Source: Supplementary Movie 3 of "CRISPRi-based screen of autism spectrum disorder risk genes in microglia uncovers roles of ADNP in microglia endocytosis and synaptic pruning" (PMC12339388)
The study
The authors make microglia-like cells (iTF-Microglia) and neurons (iNeurons) from human iPSCs, grow them together, and use CRISPRi to knock down autism risk genes in the microglia. They measure microglial activation state and how the cells handle beads, synaptosomes and synaptic material from live neurons.

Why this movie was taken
It is part of testing the coculture assay before the screens. Neurons express the presynaptic protein synaptophysin fused to Gamillus, an acid-tolerant green fluorescent protein that should stay bright in acidic compartments (green). Microglia express a membrane marker, given in the figure legend as Lck-mApple (gray/white). No knockdown or drug is mentioned for this time lapse. It is a single panel with no printed clock or scale bar; frame interval and scale are not stated. The file has no descriptive caption; that it is one of the coculture time lapses is judged from the frames and text, and its exact matching figure panel is unsure.

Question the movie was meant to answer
How do microglia behave among living neurons, and what happens over time to the green neuronal material near them?

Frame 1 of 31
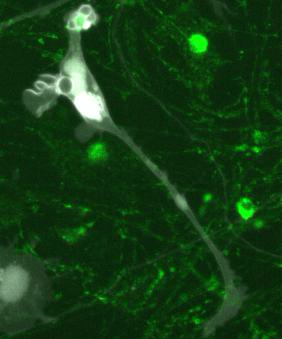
Microglia are the phagocytes of this coculture. They survey neurons with motile, actin-driven processes and enclose debris or synaptic material in membrane cups, which close into phagosomes and then acidify and fuse with lysosomes. Synaptophysin normally sits in synaptic vesicles, so the small Gamillus puncta strung along fine neurites probably mark presynaptic sites or vesicle clusters in transit. Because Gamillus tolerates acid, engulfed material should stay visible until it is degraded, letting the movie test whether microglia take up neuronal material and what becomes of it.

The central microglia is already polarised and active. It spans the neurite network with a long process ending in a broad foot. Lck-mApple outlines folded ruffles and a round, dark-centred vacuole on its flank, suggesting macropinocytosis or phagocytic cups. At the opposite tip, a cluster of membrane rings surrounds some Gamillus signal, which may be earlier cargo, though one image cannot prove it is inside. The intense signal in the cell body probably reflects packed internal membranes.

Several large Gamillus-bright bodies, probably swollen neurites or neuronal debris, lie nearby. One sits just beyond a pale protrusion from the cell body, still apparently separate, making it a candidate target. A second, flatter microglia lies at the edge.

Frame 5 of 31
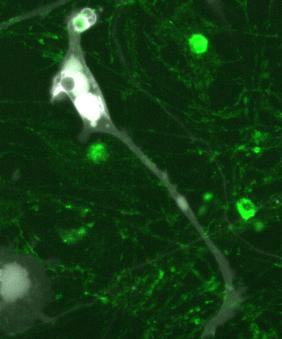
The microglia runs one cycle of ruffling on its flank: it pushes out a lamella, folds it and pulls it back. The sheet first flattens into a broad, thin fan, as expected when branched actin polymerises under the membrane. Its rim then curls into Lck-mApple-bright folds, where membrane doubles up, and the sheet collapses against the cell body, probably as actin disassembles and myosin pulls. The fan carries no obvious Gamillus cargo home, so this looks more like sampling or macropinocytosis than capture, although no new vacuole is clearly seen forming. The round vacuole keeps its size while the sheet comes and goes and stays free of Gamillus, so it is probably a closed, fluid-filled compartment rather than an open cup.

In the terminal cluster, the rings rearrange, and the Gamillus signal now sits within one distinct membrane ring, strengthening the case for enclosed neuronal material. Near the Gamillus-bright body below, the small protrusion narrows without taking it up: proximity alone has not triggered engulfment.

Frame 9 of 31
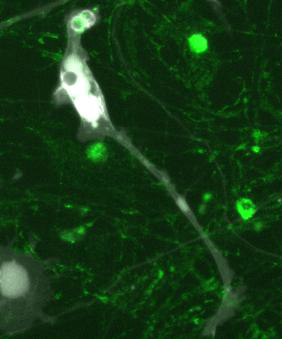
The microglia shifts its protrusive activity toward the Gamillus-bright body below it. The narrow protrusion there broadens steadily into a thin lamella that fills the concave edge between it and the long process, so its front now lies almost against the body. Gradual widening fits sustained Arp2/3-driven actin branching, unlike the quick fold-and-collapse on the flank. The body could be releasing "find-me" or "eat-me" signals, but this could also be undirected spreading. No cup rises around it, so this is approach rather than engulfment.

Elsewhere ruffling continues: the flank fold thins, a flat sheet spreads beneath it, and a small ruffle appears near the neck. The round vacuole stays intact and Gamillus-free while it shifts a little along the flank.

Far from the cell body, where neurite puncta touch the narrowing above the foot, a compact Lck-mApple spot emerges, with Gamillus signal gathering beside it. This could be a local membrane fold gripping neuronal material, or a neurite crossing. In the terminal cluster, Gamillus persists within its membrane ring, so nothing yet shows degradation.

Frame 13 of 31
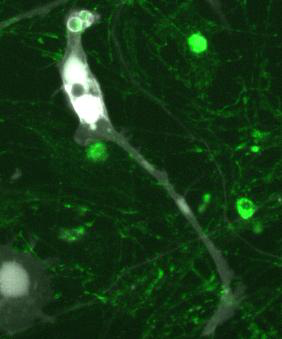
The microglia's lamella now reaches the Gamillus-bright body, and its edge begins to curve around it. The front flattens against the near side, then a slightly brighter Lck-mApple lip appears along one shoulder, consistent with membrane doubling up as a rim. This could be an early phagocytic cup, in which receptors engaging the target locally drive actin. The far side remains uncovered and the body has neither moved nor shrunk, so uptake is not established; the sheet could also simply be overlapping it.

On the flank, the ruffle extends, folds and collapses within a few frames, leaving a thin spike, probably a retraction fibre or filopodium. The Gamillus-free vacuole moves inward by about one diameter without changing size and settles between the two brightest parts of the cell body. Such travel supports a closed compartment, perhaps carried by dynein along microtubules or pushed as the cell body reshapes.

In the terminal cluster, one membrane ring sharpens, and its Gamillus signal fades only as much as the neurites do, which points to bleaching rather than degradation. At the foot, the compact Lck-mApple spot brightens beside a Gamillus punctum.

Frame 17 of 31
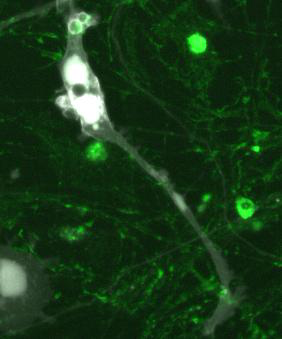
The microglia abandons its approach to the Gamillus-bright body. The lamella's rim sharpens into a wavy Lck-mApple-bright edge, as membrane buckles or folds up, then draws back steadily toward the cell body. The target stays behind, uncovered, so my earlier suggestion of an early phagocytic cup now looks unlikely; this was contact or overlap without engulfment. Engagement was probably too weak to sustain actin growth around it.

As that front withdraws, the flank launches a new lamella, which spreads quickly, curls at its rim, then crumples into compact loops against the cell. Such loops could trap fluid as macropinosomes, but none is seen sealing or moving inward. The two fronts may compete for a shared actin and membrane supply, though independent cycles would look similar.

The vacuole holds its place and size. In the terminal cluster, the enclosed Gamillus keeps pace with the neurites' own fading, so the material persists. A small Gamillus punctum just outside the cluster vanishes as a patch on the cluster's side brightens. That could be a local pick-up, but its path cannot be followed.

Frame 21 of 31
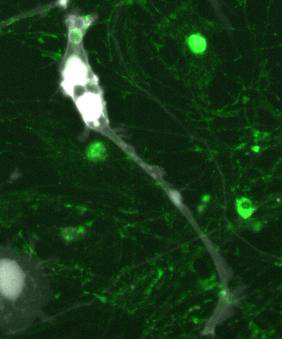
The microglia now appears to carry its Gamillus-containing compartment inward. The membrane ring leaves the terminal cluster, slowly at first and then faster, and enters the narrow neck, still filled with signal. A second, smaller, largely Gamillus-free ring starts to follow, while a Gamillus patch stays at the tip. This directed movement is the best evidence so far that the neuronal material is inside. In zebrafish, microglial phagosomes form at branch tips and are then transported to the cell body (PMC9674339); in macrophages dynein carries large phagosomes (PMC5719076). Its capture was not seen, and persisting signal cannot report acidification.

On the flank, the loops condense into a dense Lck-mApple mass that flattens back, returning membrane to the cell body. The first vacuole begins to shrink, losing about a seventh of its diameter, and a second dark, Gamillus-free vacuole becomes clear beside it, perhaps a macropinosome, a swelling endosome or one coming into focus.

The lamella has withdrawn further, leaving the Gamillus-bright body untouched. At the foot, the Lck-mApple spot and its neighbouring Gamillus punctum now overlap.

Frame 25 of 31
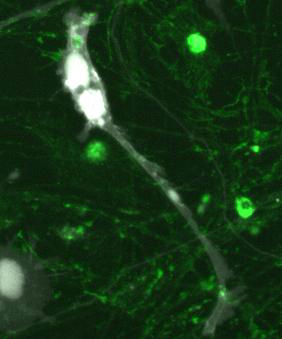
The microglia's Gamillus-containing compartment slows as it nears the cell body. Its sharp Lck-mApple rim becomes less distinct and its diameter is perhaps a tenth smaller, but its Gamillus signal stays as strong relative to the neurites as before. Maturing compartments can lose fluid, but tilt, focus or brighter surrounding membrane could explain so small a change, and acid-tolerant Gamillus cannot show whether the pH has dropped. The bright upper lobe also extends toward it.

The first Gamillus-free vacuole shrinks clearly, losing about another quarter of its diameter and becoming squeezed as the bright lobes on either side draw closer. Macrophage macropinosomes shrink by losing ions and water (PMC9203271), which would fit, although compression would look similar. The vacuoles do not visibly merge. The smooth upper lobe resembles the nucleus-like body in the flat neighbour and may overlie the nucleus. The lower lobe is too bright to show its structure, so packed membranes remain the better guess there.

Small ruffles or blebs appear beside the upper lobe, while only a stub remains near the uneaten Gamillus-bright body.

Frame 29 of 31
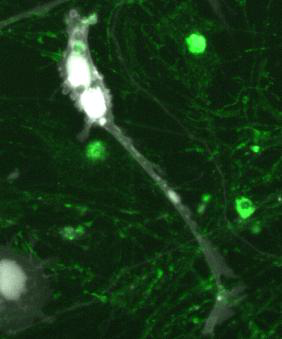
The microglia's cell body begins blebbing or making small cup-like ruffles across much of its surface, while its Gamillus-containing cargo comes to lie beside the upper lobe. Rounded, Lck-mApple-rimmed loops appear first along one side; a prominent one then emerges opposite and is gone by the next frame. Such brief bulges fit actomyosin pressure pushing membrane off the cortex until actin rebuilds beneath it, although actin-driven macropinocytic ruffles could look similar. The cell keeps its long process and stays extended, so this is not evidence of death.

The cargo compartment moves a short way further inward and its outline sharpens again. It shrinks no further and its Gamillus signal does not drop, so no digestion is evident. The two Gamillus-free vacuoles remain small and separate.

At the far end, the process broadens just above the foot while the link between them narrows to a thin strand. The compact Lck-mApple spot slides into the foot and brightens while its Gamillus signal weakens. This could be captured neuronal material being processed, or membrane tightening as a neurite slips free. The nearby Gamillus-bright body remains uneaten.

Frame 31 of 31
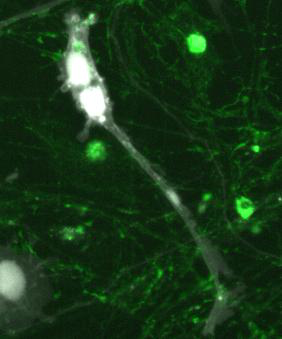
The microglia's surface activity eases but does not stop, and it ends the movie without taking up the neighbouring Gamillus-bright body. Most of the small bulges facing away from the loops flatten, and a ripple on the long process disappears, while one Lck-mApple-rimmed loop on the opposite flank pushes further out. Such local, short-lived protrusions fit blebs being reabsorbed as the actin cortex rebuilds, or small ruffles folding back. The process stays broad just above the foot and joined to it by a thin strand, while the foot's finger-like side protrusions thin.

The Gamillus-containing compartment stays pressed against the upper lobe and its outline blurs against membrane beside it. Its signal has fallen no faster than that of the surrounding neurites, so I still see no clear digestion; lying beside the lobe does not show fusion with lysosomes.

Overall, this microglia repeatedly samples its surroundings, rejects or fails to engage one large target, and transports apparently internalised synaptophysin-Gamillus inward. Whether that came from live synapses or debris remains unknown, because its capture preceded the movie.

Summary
Microglia sample neurons with actin-driven protrusions, internalise selected material and carry it inward for digestion. Synaptophysin-Gamillus should keep that cargo visible in acid. No clock is given, so times are frame numbers.

The central microglia kept its long process throughout while its flank repeatedly spread, folded and retracted lamellae (frames 1-21). From frames 5 to 13 a lamella advanced to a large Gamillus-bright body. By frame 17 it was withdrawing, and by frame 25 only a stub remained, leaving the target uneaten. A Gamillus-free vacuole moved from the flank to between the two bright lobes by frame 13, kept its size to about frame 19, then lost about a third of its diameter by frame 25, probably by losing fluid or being squeezed.

A membrane-ringed, Gamillus-containing compartment was clear at the opposite tip from frames 5 to 17. It entered the neck around frame 21, with a second, largely Gamillus-free ring behind it, and lay beside the upper lobe by frames 29-31, probably carried along microtubules. At the far end, the process narrowed to a thin strand above the foot (frames 25-31). Late small bulges came and went, as blebs or small ruffles would.

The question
The movie answers this partly. It shows clearly that a microglia among neurons keeps a long process while continually probing, and that contact with neuronal material need not lead to engulfment (frames 9-25). It gives good but indirect evidence that some Gamillus material is internal: the signal sits within an Lck-mApple ring and travels along the cell (frames 17-31). In zebrafish, microglia form phagosomes at branch tips and transport them to the cell body (PMC9674339), which fits.

It does not show that cargo being captured, nor whether it came from live synapses or debris. From frames 9 to 31 the cargo faded by about 15%, no more than the neurites around it, which fits bleaching; digestion is not shown, and acid-tolerant Gamillus cannot report acidification. One main cell cannot establish how common this is.

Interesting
1. The cell body looks double-lobed from about frame 13. Earlier the two parts are joined; a gap opens as the vacuole moves in, then narrows as it shrinks. The smooth upper lobe may overlie a nucleus displaced by the vacuole, and the brighter lower one may be packed internal membranes. Two nuclei or overlapping cells are possible. Confidence is low, because the lobes become too bright to show structure. A DNA dye, a LAMP1 marker and z-stacks would test this.

2. A compact Lck-mApple spot forms at the neck of the foot by frame 9, beside neurite puncta. Local Gamillus rises to about 1.7 times the surrounding level by frame 17; the two signals overlap by frame 21. By frame 29 the spot has slid into the foot, brighter in Lck-mApple but weaker in Gamillus. It could be local uptake far from the cell body, or a neurite gripped and released. Confidence is low to moderate. Fast confocal stacks with a lysosome marker would separate these.

3. The lamella meets the Gamillus-bright body and then retreats (frames 13-25), just before the cargo at the opposite tip sets off inward. In zebrafish, microglia engulf one apoptotic neuron at a time, and about 40% of phagocytic cups are aborted (PMC9674339), so this cell may have been committed elsewhere. The target may instead lack "eat-me" signals, carry CD47, or lie at another depth. I am confident of the retreat, not its cause. Annexin V labelling, CD47 blockade, a centrosome marker and 3D imaging would help.

